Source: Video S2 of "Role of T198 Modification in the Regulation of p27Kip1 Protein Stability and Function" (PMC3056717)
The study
The authors change the last amino acid of the cell-cycle inhibitor p27, threonine 198, in human cancer cell lines and mouse fibroblasts, and test what this residue and its phosphorylation do for the protein's stability, cell proliferation and cell motility.

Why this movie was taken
It is part of the motility tests. U87MG human malignant glioma cells were transfected with p27 T198V fused to EGFP (green, shows where the fusion protein is). In T198V, valine replaces threonine, so the site cannot be phosphorylated. One day later the cells were plated on fibronectin-coated glass-bottom dishes and followed as they adhered, at 37°C. Green fluorescence is overlaid on a grey transmitted-light image, in a single panel; cells without green are also visible. The methods give one image every 2 min for 2 h with a 63× objective; the file has 54 frames. No clock or scale bar is visible in the frames supplied.

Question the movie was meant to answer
How do cells expressing this p27 mutant behave and move on fibronectin, and where in the cell is the green protein?

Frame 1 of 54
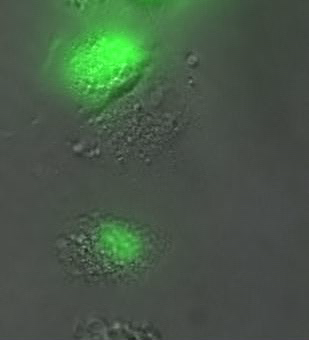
These glioma cells are settling onto fibronectin, a matrix that integrins grip. In adhering cells generally, integrin engagement drives actin-based protrusion through Rac, while RhoA-driven contraction and microtubule turnover help shape and move the cell. p27 can act in both of the main compartments: in the nucleus it restrains cyclin-CDK complexes, and in the cytoplasm it has been reported to bind RhoA and the microtubule destabiliser stathmin. Phosphorylation of T198 has been linked to p27 stability and cytoplasmic localisation, so T198V-EGFP asks what p27 does when that switch is lost.

The cells have already attached, and at least some have begun to spread. The isolated expressing cell holds the fusion protein almost entirely in its oval nucleus, surrounded by granular, nearly signal-free cytoplasm and a thin margin. A much stronger expresser is brightest over its probable nucleus but also carries signal through its granular cytoplasm, so the mutation does not strictly exclude p27 from there; overexpression may contribute, and glare from this thick cell blurs the boundary. Pressed against it lies a flatter, granular cell with little or no signal of its own, a useful internal comparison. One frame cannot show whether any of them is migrating.

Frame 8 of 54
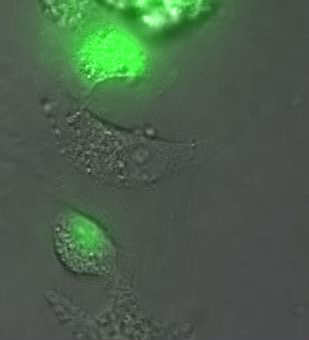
The cells are remodelling their contacts and outlines, and because neighbours move in different directions, this is cell movement and not stage drift. The strong expresser and the cell without signal have pulled apart: their contact unzipped progressively, leaving curved free edges joined by a thin strand at one end. Such edges suggest actomyosin tension pulling between remaining adhesions, though a movie without actin or myosin markers cannot show it. On its free flank the strong expresser meanwhile puts out short-lived, ruffle-like veils that carry T198V-EGFP (clearest in frames 3 and 4), so some fusion protein reaches the thin cell edge. The partner stays flat and elongated, with a now visible nucleus free of fusion protein.

The isolated expresser instead contracts, with the largest step between frames 4 and 5. It loses the thin margin on one side, its nucleus shifts the opposite way by more than half its length, and it ends compact, sharply edged and probably thicker. Contractility outpacing protrusion would explain this. An unlabelled cell extends toward it and comes close only after shrinkage began, so contact probably did not start it. T198V-EGFP remains mainly nuclear; the faint cytoplasmic haze may simply reflect thickening. A single contracting cell cannot tie this behaviour to the mutant.

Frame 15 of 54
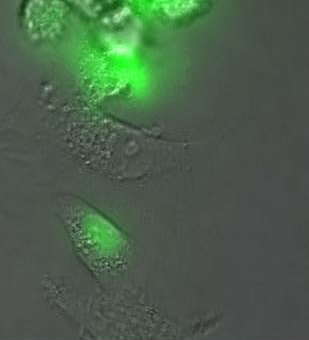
The isolated expresser reverses its contraction and re-spreads into a spindle, so the earlier rounding was a phase in a cycle and not detachment. From about frame 10 it tapers at both ends. One end thins into a nearly clear margin, while the other reaches the unlabelled cell below, itself now flatter. Its opposite flanks move in the same direction and the nucleus goes with them, so the body shifts as well as elongates. Renewed actin protrusion with contraction of the retreating flank could drive this. The flatter cytoplasm is almost free of T198V-EGFP, supporting thickness as the source of the earlier haze.

The strong expresser extends granular cytoplasm back toward its former partner, gradually narrowing the gap from the strand end until the two appear to touch again. A group of rounded cells, at least one of them labelled, crowds in from above, and from about frame 9 one comes to lie over the strong expresser's far side. Its signal now looks concentrated in a compact bright region, probably the nucleus, beside dimmer cytoplasm. The overlying rounded cell and a redistribution of cell thickness could both exaggerate this peak without p27 changing compartment. Cells without signal also reshape, so none of this is yet specific to the mutant.

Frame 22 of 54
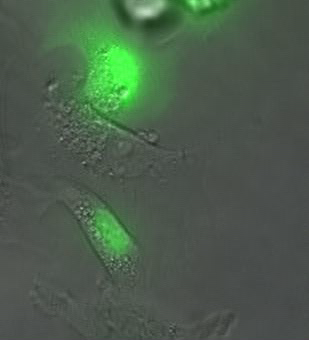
The isolated expresser is polarising along one axis. It narrows into a longer spindle, and the end away from the unlabelled cell below opens into a broad, granule-free margin, probably a thin actin-driven lamella. The other end stays in contact with that cell. Its nucleus lengthens along the same axis, as expected if tensed flanks squeeze it, while granules gather mainly beside it and at its ends. T198V-EGFP stays nuclear as the cell reshapes, and its dimmer patches are probably nucleoli. The nucleus has barely moved toward the new margin, so this is polarisation more than net migration.

The strong expresser steadily closes the notch beside its partner, while its opposite flank draws inward and becomes concave. The rounded cells above separate from it, exposing a sharply bounded bright oval that further supports a nuclear peak, although saturation prevents measuring the nuclear-to-cytoplasmic ratio. Its partner's facing edge straightens, suggesting tension there, but signal near that edge may be glare or overlap.

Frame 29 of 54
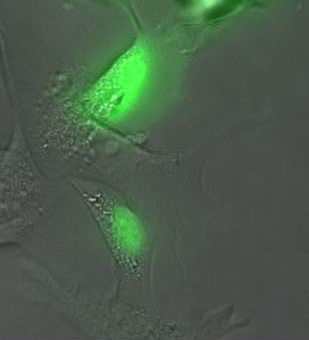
The isolated expresser abandons the polarity it was building. Its broad, granule-free end narrows to a point where it meets a large unlabelled cell arriving alongside, so that end was not a lasting front. The other end thins to a strand toward the cell below. The nucleus instead swings sideways by about half its width, against the flank facing open substrate, where faint curved edges suggest a new, very thin lamella. Protrusion has probably switched to the free side, perhaps because contact suppresses it elsewhere. T198V-EGFP travels with the nucleus and stays in it.

The strong expresser's concave flank steadily straightens into a taut edge. One corner holds at its partner. The other is drawn into a thin process that leaves the field in a different direction from the rounded cells, which are moving off, so its anchor is out of view and those cells are not visibly pulling it. This fits contractile tension between two held ends. The bright region lengthens along this axis, while the granular cytoplasm keeps weaker signal. The partner's nucleus moves opposite to the isolated expresser's, so these are cell movements, and cells without signal still remodel too.

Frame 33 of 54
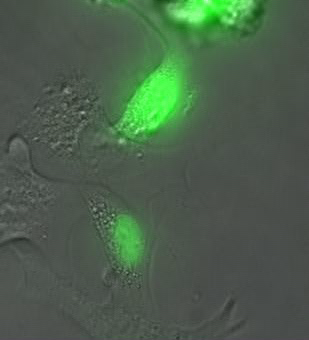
The strong expresser now migrates, moving its body away from its partner toward open substrate by nearly half of its length. Thin, changing ruffle-like structures appear ahead of its free flank, suggesting actin protrusion there, while the rear corner slides off the partner and granular cytoplasm compacts behind. The long thin process at its other end stretches and bends but holds. As the expresser leaves, the partner's straight free edge collapses: the bead that has ridden on that edge since the first frames is drawn back toward the expresser's rear corner, the edge shortens to a knob-ended stub by frame 31, and it is gone soon after. Loss of the distal adhesion of a tensed edge would do this, so the separation releases tension in the unlabelled cell too.

The unlabelled neighbour's long process gives way between frames 31 and 32 to a blunt lobe that then shrinks, probably abrupt adhesion release followed by contractile recoil.

The isolated expresser mostly holds its shape, its nucleus slipping slightly toward the cell below. T198V-EGFP stays nuclear there; saturation in the strong expresser now hides any nuclear boundary. Release of adhesions in cells with and without signal argues against a mutant-specific effect.

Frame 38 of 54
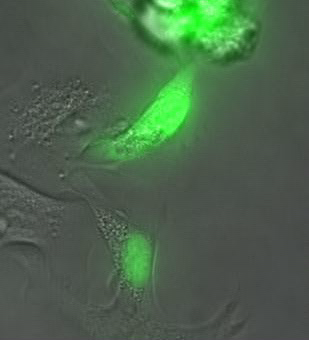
The strong expresser reverses its apparent polarity: the end that was its rear becomes the protruding end. The ruffle-like structures on its free flank are gone by frame 34. A blunt, smooth lobe then grows past the former partner and spreads from about frame 36 into a thin, granule-poor margin, probably an actin-driven lamella. The body stays near its new position, so the earlier advance toward open substrate was not sustained. The rounded cells slide in over the thin process at its other end, so the visible part of that process shortens without any need for contractile pulling. As the cell elongates, its bright probable nucleus becomes distinguishable again from dimmer cytoplasm, and weak T198V-EGFP signal reaches the lobe.

The isolated expresser's nucleus slides steadily toward the cell below by about a third of its own length, past granules lagging at the opposite end. It keeps the fusion protein while taut concave flanks suggest tension along the cell. The unlabelled neighbour finishes absorbing its lobe, and the partner's granules shift away, so cells without signal still remodel too.

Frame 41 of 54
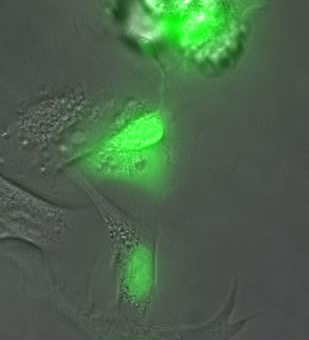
The strong expresser turns its protrusion again, from its tip to its flank. The broad base of its process beside the rounded cells collapses by frame 39 into a thin tether, which lengthens as the body pulls away, resembling a retraction fibre still held at its far end. Farther along this strand, beside the rounded cells, a small labelled swelling is visible at frame 39, probably trapped cytoplasm. The lobe past the former partner narrows to a pointed tail, so it was not a lasting front. Between frames 40 and 41, within one interval, the flank facing the isolated expresser opens into a broad fan, its free corner advancing by more than a third of the neighbour's nuclear length, probably by rapid actin-driven spreading as cytoplasm flows in, since granules and vacuole-like bodies enter its base. T198V-EGFP fills the fan out to its edge, while a sharply bounded bright oval, probably the nucleus, stays behind it. This is strong evidence that the cell truly holds cytoplasmic p27, although high expression may explain it.

The isolated expresser's nucleus continues slowly toward the cell below, now with its granules following and a smooth process stretching behind. Its fusion protein remains nuclear, so both cells reshape despite different p27 distributions.

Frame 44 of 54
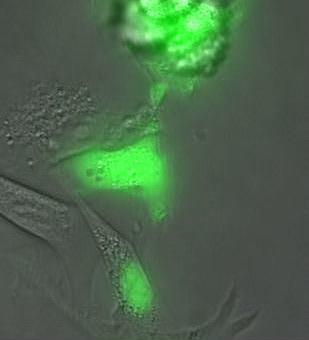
The strong expresser moves its body into the fan it had just opened, so that spreading led to real displacement. By frame 42 the bright peak fills the fan's base, and its partner-facing side then keeps drawing away toward the isolated expresser. Contraction behind the new adhesions probably pulls the nucleus and cytoplasm forward. The fan's leading edge gains less ground: by frame 44 it has narrowed to one corner process with a small ruffle-like tip. T198V-EGFP extends into that process, but saturation hides the nuclear boundary. The tether holds, and a labelled swelling, probably the one already on this strand at frame 39, comes clear of the rounded cells by frame 42 and is drawn along toward the body, as trapped cytoplasm on a pulled strand would be.

The isolated expresser's nucleus, still holding the fusion protein, slides onward and tilts. Between frames 43 and 44 its thin free margin collapses into a taut flank, suggesting lost adhesion. The unlabelled neighbour had already withdrawn the bulge on its far margin, mainly between frames 41 and 42, leaving a straighter spindle, so sudden retraction does not require the mutant.

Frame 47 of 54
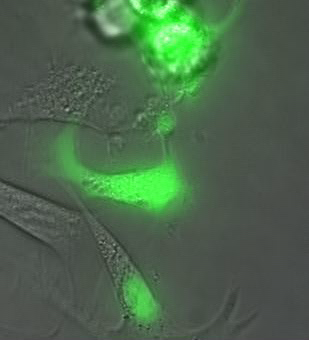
The strong expresser comes away from its former partner and is held mainly at two ends. Its facing flank retreats, opening clear substrate between the cells and exposing the partner's thin edge. Between the anchors the flank bows inward, as actomyosin tension would produce. The fan's corner process is gone by frame 45, so that front was not sustained, although the body keeps shifting away from the partner.

The pointed tail broadens instead, becoming a smooth, granule-free lobe by frame 46 and a curved horn by frame 47. Its tip follows the partner's withdrawing edge, so it may be protruding or being pulled by a remaining contact. T198V-EGFP fills the horn and surrounds vacuole-like bodies, further evidence for cytoplasmic p27. The tether thins and its labelled swelling rounds into a bead, suggesting cytoplasm gathering as the strand is stretched.

The isolated expresser narrows further as its nucleus advances slightly, still holding the fusion protein, so slow nuclear translocation continues beside faster remodelling.

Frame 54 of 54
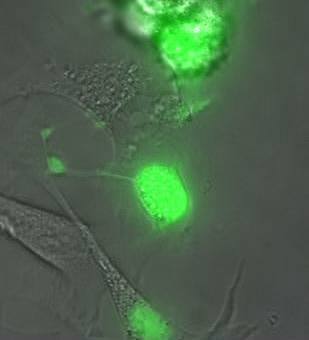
The strong expresser loses its spread shape and rounds up, probably because actomyosin contraction outruns its adhesion. The horn thins by frame 49, so it was not a lasting front. By frame 51 it is a narrow strand, and from frame 52 an oval body stays tethered to two labelled nodes, probably cytoplasm left at old adhesions. The tether joining the body to the labelled bead is gone by frame 52, and the bead stays on the far side, as expected if the strand broke or let go near the body. A faint labelled fringe toward the isolated expresser may be a new thin lamella. The dimming at frame 53 affects every cell and recovers at frame 54, so it reflects focus or exposure, not p27 loss.

The unlabelled partner's edge bows into a tensed arc. The isolated expresser's nucleus advances about half its length, still holding T198V-EGFP, with granules following and a longer tail behind. A strongly labelled rounded cell in the group above never spreads in this interval and puts out only thin processes.

The two followed T198V-expressing cells therefore remain motile, with p27 mainly nuclear in one and also cytoplasmic in the other, while a third expresser stays round; so few cells cannot rank their motility.

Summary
U87MG cells adhere to fibronectin and move by cycles of protrusion, adhesion, contraction and release; actin, myosin and integrins probably drive these, but none is labelled. Times assume 2 min per frame. By frame 8 (14 min), the strong expresser parted from its unlabelled partner while the isolated expresser contracted. The isolated cell re-spread by frame 15 (28 min) and became a spindle by frame 22 (42 min), but abandoned its broad end by frame 29 (56 min). Its nucleus then travelled about one and a half of its own lengths toward the cell below by frame 54 (106 min), drawing out a long tail. The strong expresser touched its partner again, moved toward open substrate by frame 33 (64 min), opened a fan within one interval at frames 40–41 (78–80 min) and moved its body into it by frame 44 (86 min). It then lost its fronts and rounded up, still tethered, from frame 52 (102 min), having moved about two of its own starting lengths. Unlabelled neighbours also extended, retracted and released processes, and a strongly labelled rounded cell stayed round in the later part of the movie.

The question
The movie answers this partly. Cells expressing T198V can spread, change shape, reverse polarity and displace their bodies (frames 15, 33, 44 and 54), so losing this phosphorylation site does not abolish motility. The fusion protein is mainly nuclear in the isolated expresser throughout (frames 1, 22, 33, 44 and 54). The strong expresser has a probable nuclear peak (frames 22 and 41) and clear cytoplasmic signal in early ruffles, fan and horn (frames 3, 41, 44 and 47). T198 phosphorylation is therefore not strictly required for p27-EGFP to occupy cytoplasm, though overexpression may explain this; p27 T198A was likewise found in both compartments in osteosarcoma cells (PMC6467888). Saturation prevents measuring ratios. In the paper's companion movies of T198E, two cells with cytoplasmic signal moved by at most about half a cell length, whereas cells with nuclear signal travelled. The strong T198V cell moved with p27 in its cytoplasm, which hints that the residue matters to what cytoplasmic p27 does. Two followed expressers, without matched wild-type or EGFP-only cells, cannot show whether the mutation changes motility.

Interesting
1. The strong expresser leaves labelled nodes on its retraction strands (frame 54). They could be cytoplasm trapped at old adhesions or migrasomes, which form by local swelling of retraction fibres (PMC9950420). The nodes are clear, their identity is a guess. Imaging paxillin and tetraspanin-4, with soluble mCherry as a volume control, would separate these.

2. The isolated expresser's nucleus advances between taut flanks, with granules following (frames 33–54). In U87 cells on fibronectin strips, coupled movements of nucleus and cell were driven by actomyosin contraction (PMC3972233), so rear contraction is a good candidate, but pulling from the front is possible. Movement is certain, mechanism is not. Label myosin II and the centrosome, then inhibit myosin or disrupt LINC complexes.

3. The strong expresser repeatedly makes fronts it does not keep (frames 33–47), then rounds. Cytoplasmic p27 might destabilise polarity by altering RhoA or stathmin, and T198 phosphorylation is reported to regulate stathmin binding (PMC6442415), but contacts, overexpression or phototoxicity could also act. The switching is clear; a p27 link is weak. Compare many isolated cells at matched cytoplasmic expression with T198V, T198E, wild-type p27 and EGFP, using a RhoA biosensor, a microtubule marker and low light.

